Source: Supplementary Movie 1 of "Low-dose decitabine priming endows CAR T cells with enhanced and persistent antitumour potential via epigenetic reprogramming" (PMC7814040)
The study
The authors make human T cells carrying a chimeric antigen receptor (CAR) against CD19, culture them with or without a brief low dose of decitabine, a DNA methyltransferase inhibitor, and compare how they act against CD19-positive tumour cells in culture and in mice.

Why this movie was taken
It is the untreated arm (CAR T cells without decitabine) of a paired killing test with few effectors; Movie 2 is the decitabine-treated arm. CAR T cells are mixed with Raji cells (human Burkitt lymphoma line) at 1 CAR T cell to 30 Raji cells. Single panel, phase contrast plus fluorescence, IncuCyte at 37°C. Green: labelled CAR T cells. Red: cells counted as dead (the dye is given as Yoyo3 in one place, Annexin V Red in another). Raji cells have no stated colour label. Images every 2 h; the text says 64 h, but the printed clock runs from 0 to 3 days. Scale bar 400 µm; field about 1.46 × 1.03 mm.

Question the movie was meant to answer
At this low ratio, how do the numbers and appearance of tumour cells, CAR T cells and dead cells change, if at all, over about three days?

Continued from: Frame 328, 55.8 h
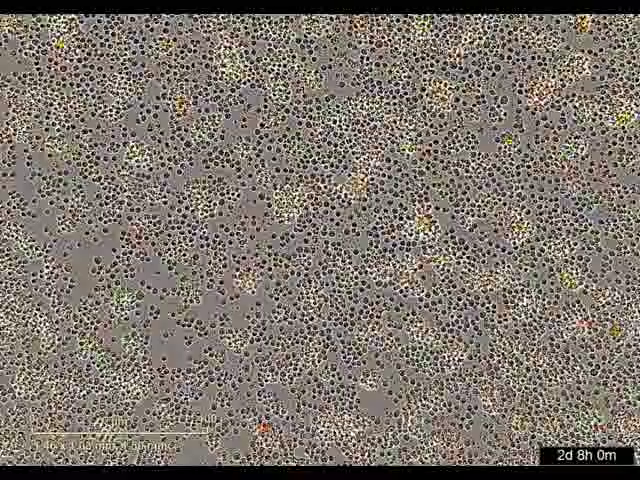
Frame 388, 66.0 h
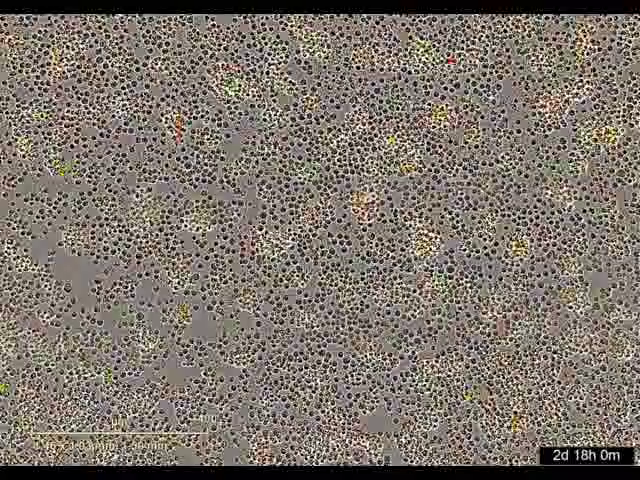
The tumour remains in control at 66 h, but its filling of the substrate has levelled off. Raji cells form a more even, nearly continuous layer, yet those visible in the plane are no more numerous than at 56 h, and the lower-left and main left-hand gaps have shifted and reshaped without closing further. Some clumps look less bright and piled up than in the mid-forties, so outward spreading probably did part of the earlier filling. Division may continue out of sight in stacked cells. Slower growth could come from crowding or nutrient depletion as well as killing.

CAR T cells and death still coincide at the same long-lived sites. The upper right-of-centre group keeps mixed label throughout, with death-dye signal appearing beside it at 62 and 64 h and surrounding it more diffusely at 66 h. This fits continuing local kills, though dying T cells remain possible. A compact body with death dye but little CAR T label is bright near the top at 64 and 66 h, so it is more probably a dead Raji cell. Yet intact Raji cells still crowd these sites, and CAR T label forms no expanding cluster.

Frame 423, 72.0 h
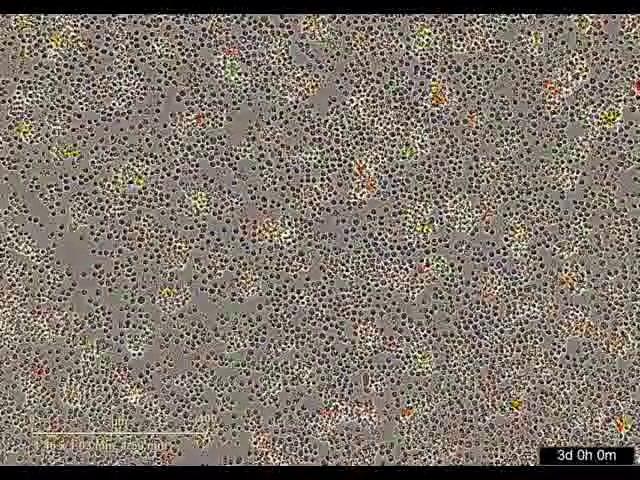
The tumour ends the three days abundant and largely intact, so untreated CAR T cells have not cleared it at this ratio. Raji cells remain round and still spread into the remaining space: the lower-left gaps shrink by about half between 66 and 72 h, while the main left-hand gap persists, somewhat smaller, and small gaps reopen at upper centre. Cells visible in the plane have hardly increased over these hours, so this is mostly spreading and regrouping. Growth has probably slowed through crowding or nutrient depletion, perhaps with some killing, though stacking could hide further division.

Death remains tied to CAR T sites. In a small Raji group just beside the upper right-of-centre knot, mixed label at 66 h gives way to strong death-dye signal at 68 h, then a weaker patch to 72 h: a local kill or a dying T cell. The central and upper right-of-centre knots keep death signal throughout. The compact body near the top is gone by 68 h, perhaps broken down or drifted. Scattered death patches at the bottom are seen mainly at 72 h, too late to call a rise.

Once the field shift is allowed for, most brighter CAR T label at left lies at existing sites, so major expansion remains unproven.

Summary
CAR T cells bind CD19 on Raji cells and can kill them one after another. At 1 to 30, control depends on serial killing and T-cell expansion outpacing tumour division. At 0 h, abundant round Raji cells surround sparse, scattered CAR T cells, with a few bodies already dead. Through 20 h the Raji cells regroup, with slight growth at most and no clearance. From about 16 to 24 h, CAR T and death labels coincide in small knots within Raji clumps, some lasting many hours. Between 30 and 34 h, death signal builds at one CAR T site, the best evidence of fresh local death, though the dying cell could be the T cell; that body fades by 46 h. Raji cells in the plane increase steadily, to about 1.5 times their early number by 56 h, while bare substrate falls from about a tenth of the field to about a hundredth. The in-plane number then levels off to 72 h, though stacked cells are not counted, and the tumour ends abundant and largely intact. Neither a large CAR T cluster nor clear expansion appears.

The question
The movie answers partly. It clearly shows that the tumour is not cleared: Raji cells cover more of the field at 72 h than at 0 h, remain mostly round, and show no lasting bare zone around CAR T sites. Net growth is clear in the plane, but piled-up cells prevent a full count. Dead cells stay scattered, with local signal near CAR T sites and no demonstrated field-wide rise; the brief increase at 24 h affected both labels at once and had vanished by 26 h, so it is an imaging effect. CAR T cells remain scattered; modest expansion cannot be excluded because compression distorts both labels. Large expansion would probably have shown: in Movie 2, the decitabine-treated arm with similar compression, many mixed-label clusters are visible by 12 h and grow, while Raji cells thin out. That movie starts denser and is a single field, so it shows the contrast without measuring it. Without a tumour-only culture, partial growth control here cannot be judged.

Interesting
First, mixed-label knots persist for many hours, the right-hand one from about 18 h to at least 60 h. They could be serial killing niches, stalled synapses or trapped dying T cells. At the left member of the central pair, death dye is present from about 6 h and clear CAR T label only from about 24 h, so co-location need not mean that those T cells killed. Persistence is fairly certain, its cause is not. Minute-scale imaging with a caspase reporter in Raji cells and a separate T-cell viability dye would distinguish these.

Second, only some CAR T sites accumulate death signal, while others show CAR T label among intact Raji cells. This could reflect differences in CAR level, T-cell state or target resistance. I am moderately confident, given the label quality. Single-cell nanowell killing assays, followed by profiling of the same T cells, would test it.

Third, Raji cells pile into bright clumps that are most prominent around 42 to 46 h, then form a more even layer by 56 to 72 h. Adhesion may change with crowding or T-cell cytokines, or division and settling may suffice. The change in arrangement is likely, the mechanism speculative. Tumour-only cultures, LFA-1 or ICAM-1 blockade and interferon-gamma blockade would separate these.

